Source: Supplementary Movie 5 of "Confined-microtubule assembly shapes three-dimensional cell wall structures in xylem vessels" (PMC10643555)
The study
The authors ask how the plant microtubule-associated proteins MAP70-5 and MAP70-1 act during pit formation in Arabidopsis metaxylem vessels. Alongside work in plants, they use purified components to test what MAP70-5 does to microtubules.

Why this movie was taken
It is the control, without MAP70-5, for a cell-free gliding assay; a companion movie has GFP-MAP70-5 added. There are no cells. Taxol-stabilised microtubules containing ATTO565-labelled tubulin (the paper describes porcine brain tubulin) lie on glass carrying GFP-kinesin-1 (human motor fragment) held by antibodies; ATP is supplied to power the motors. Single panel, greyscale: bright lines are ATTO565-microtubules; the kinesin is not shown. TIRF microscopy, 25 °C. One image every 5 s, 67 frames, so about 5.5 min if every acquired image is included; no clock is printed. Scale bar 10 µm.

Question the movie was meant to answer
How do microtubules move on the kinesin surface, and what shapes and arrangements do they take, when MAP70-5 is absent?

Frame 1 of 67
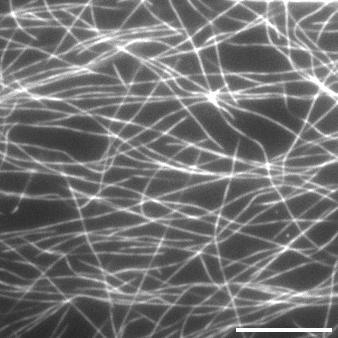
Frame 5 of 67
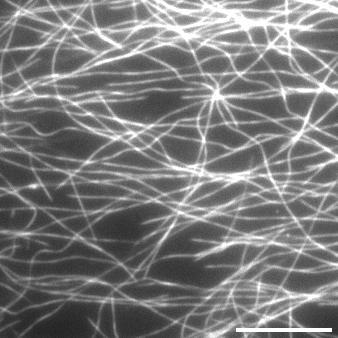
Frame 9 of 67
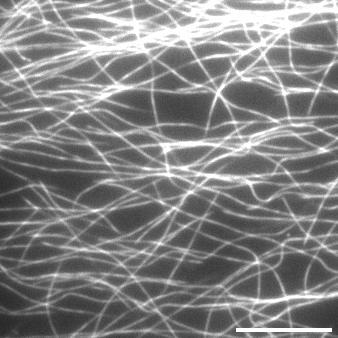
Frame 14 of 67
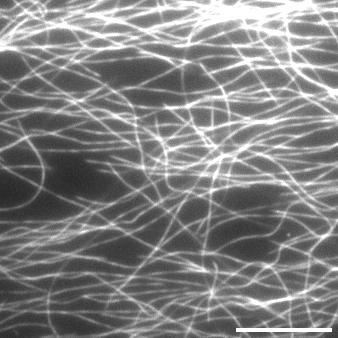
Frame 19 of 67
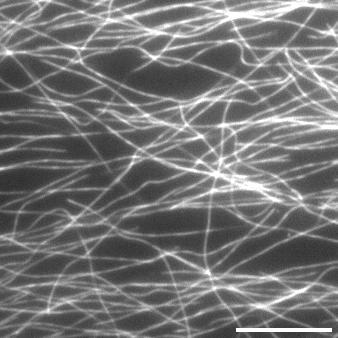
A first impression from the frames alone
The dominant direction of the microtubules may turn counterclockwise as the array evolves. The frames show mostly side-to-side filaments up to about frame 33. An oblique band rising to the right follows, and it steepens from roughly 15-20 degrees at frames 42-46 to roughly 45-50 degrees at frames 53-55. Steep filaments then fill the centre, many leaning slightly past vertical at frames 59-64. All of these steps go the same way. The earlier summary read the change as simple loss of order, but a turn of the local direction accompanied by loss of order fits the same images. Other work reports that dense kinesin-driven microtubule layers can rotate collectively, which is attributed to slight handedness in filament gliding. A chiral bias in this control would matter, because any curvature assigned to MAP70-5 would sit on top of it. This is inference from one field; filaments entering from neighbouring areas could produce the same sequence.

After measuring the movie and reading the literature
Aligned microtubules tilt 20 degrees, then lose order
In one field of gliding microtubules the common direction swings about 20 degrees counterclockwise in roughly two and a half minutes, but the later "turn past vertical" is a second set of filaments building up at another angle while the first fades, and the movie cannot tell whether the swing reflects a built-in handedness.

The cause of the tilt is untested: single filaments could not be followed in the dense layer, no second dense control movie exists, and image mirroring is unknown. What follows concerns one field.

The first reader saw microtubules whose main direction seems to turn counterclockwise, all the way past vertical. Measured in every frame, this splits into two events.

The first is a real tilt. The estimator recovered known rotations within about 1 degree and inverted under mirroring. The common direction stays near horizontal to frame 16, reaches 10 degrees by frame 28, pauses, and reaches 20 degrees at frame 43, while alignment stays high (S 0.71-0.79). Nine of nine neighbouring sub-regions tilt the same way between frames 9 and 41.

The second is mainly a replacement. The whole-field direction then stays near 20 degrees while order falls from 0.73 to 0.03. Steep filaments build up as a second population, from 3% of the signal at frame 47 to 31% at frame 63, with fewer at the angles in between and the old population still present at frame 61. The gap is partial. A band near 40 degrees does appear in frames 52-56. By the end, six sub-regions have gone counterclockwise and three clockwise, at low order. One continuous sweep is therefore not supported, although entry of filaments from the edges is not shown either.

What caused the tilt? One measured tip moves 0.66 um/s, so filaments should be replaced about three times during it. Wandering of a larger aligned layer seen through a 35 um window is the likeliest account, and the stepwise course suits it. Falling density alone does not explain the later disorder, because density recovers slightly while order does not.

Handedness is not excluded. The tilt needs about 0.2 degrees of left turn per um. In the sparse control, 18 tracks gave +0.86 deg/um, interval -0.13 to 1.89, nine turning each way: too imprecise, and at half the speed. The dense MAP70-5 movie wanders both ways. In favour of handedness, Supplementary Fig. 6 shows another control field or crop that by eye tilts the same way over 3 minutes; it may be the same chamber.

The paper reports straight gliding, persistence length and ring counts, not direction. Fig. 6c's control, captioned 3 min, looks like movie frame 1 in a wider view. The nearest paper opened, PMC9894751, finds both loop senses, set by defects. A remembered report of collective counterclockwise rotation was not found. What remains new is a measured tilt in one control field, most likely ordinary.

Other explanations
(1) Collective chiral rotation from slightly handed gliding, about 0.2. For: 9 of 9 sub-regions in frames 9-41; Supplementary Fig. 6 by eye, near horizontal at 0 min to roughly 25-35 deg at 3 min. Required bias: 20 deg / (160 s x 0.66 um/s) = 0.19 deg/um. Sparse control Movie 7: 18 tracks, 9 left and 9 right, net +0.86 deg/um, interval -0.13 to 1.89; Movie 8 (+MAP70-5): 18 tracks, 10 left, 8 right, +1.33, interval -0.09 to 2.68. Both leanings are counterclockwise but include zero and rest on few long tracks (in Movie 7 one 75 um track gives +168 of +305 deg; some tracks may be parts of one filament). Movie 7 filaments glide at 0.30 um/s, not 0.66. Against: plateaus; no further whole-field turn after f43 until order is lost; one field has a 50% chance of either sign. 
(2) Relaxation of flow alignment after buffer exchange, about 0.13. For: both dense movies start near horizontal. Against: does not predict the sign. Flow axis not given for the image. 
(3) Camera/stage rotation or scaling, about 0.02: by eye a small speck near (320, 287) holds its place in late frames; automated speck tracking failed. Mirroring unknown, so absolute handedness is untested.

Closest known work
Nearest opened: PMC9894751 (keyword passages): microtubules driven by surface motors inside an actin nematic; both loop senses occur and are set by defects, not built-in handedness. Same: collective direction of gliding microtubules. Different: imposed passive nematic, short filaments. Also opened: PMC11129142 (abstract): nematic swarms from collisions in gliding assays with surface topography; no hit for chiral or counterclockwise. PMC10709145: chiral and nematic phases of FtsZ, without motors. Not opened: PMC8866476 (listing). From memory, not found in these searches: reports of dense microtubule-kinesin layers whose order slowly rotates counterclockwise; a lead only. What is left as new: only the measured 20-deg tilt in this one control field.

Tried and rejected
First two trackers of Movie 7 failed or fragmented filaments (0 and 7 usable tracks), replaced by hysteresis segmentation. Directional cross-correlation in the dense phase was dominated by zero lag, so speed rests on one tip. Speck-based drift tracking failed. Supplementary Fig. 6 could only be judged by eye. Corrected from the first draft: steep-population percentages (now 3, 7, 21, 31), and the statement that the steep signal reached the centre last (bottom-right was lower at f52).

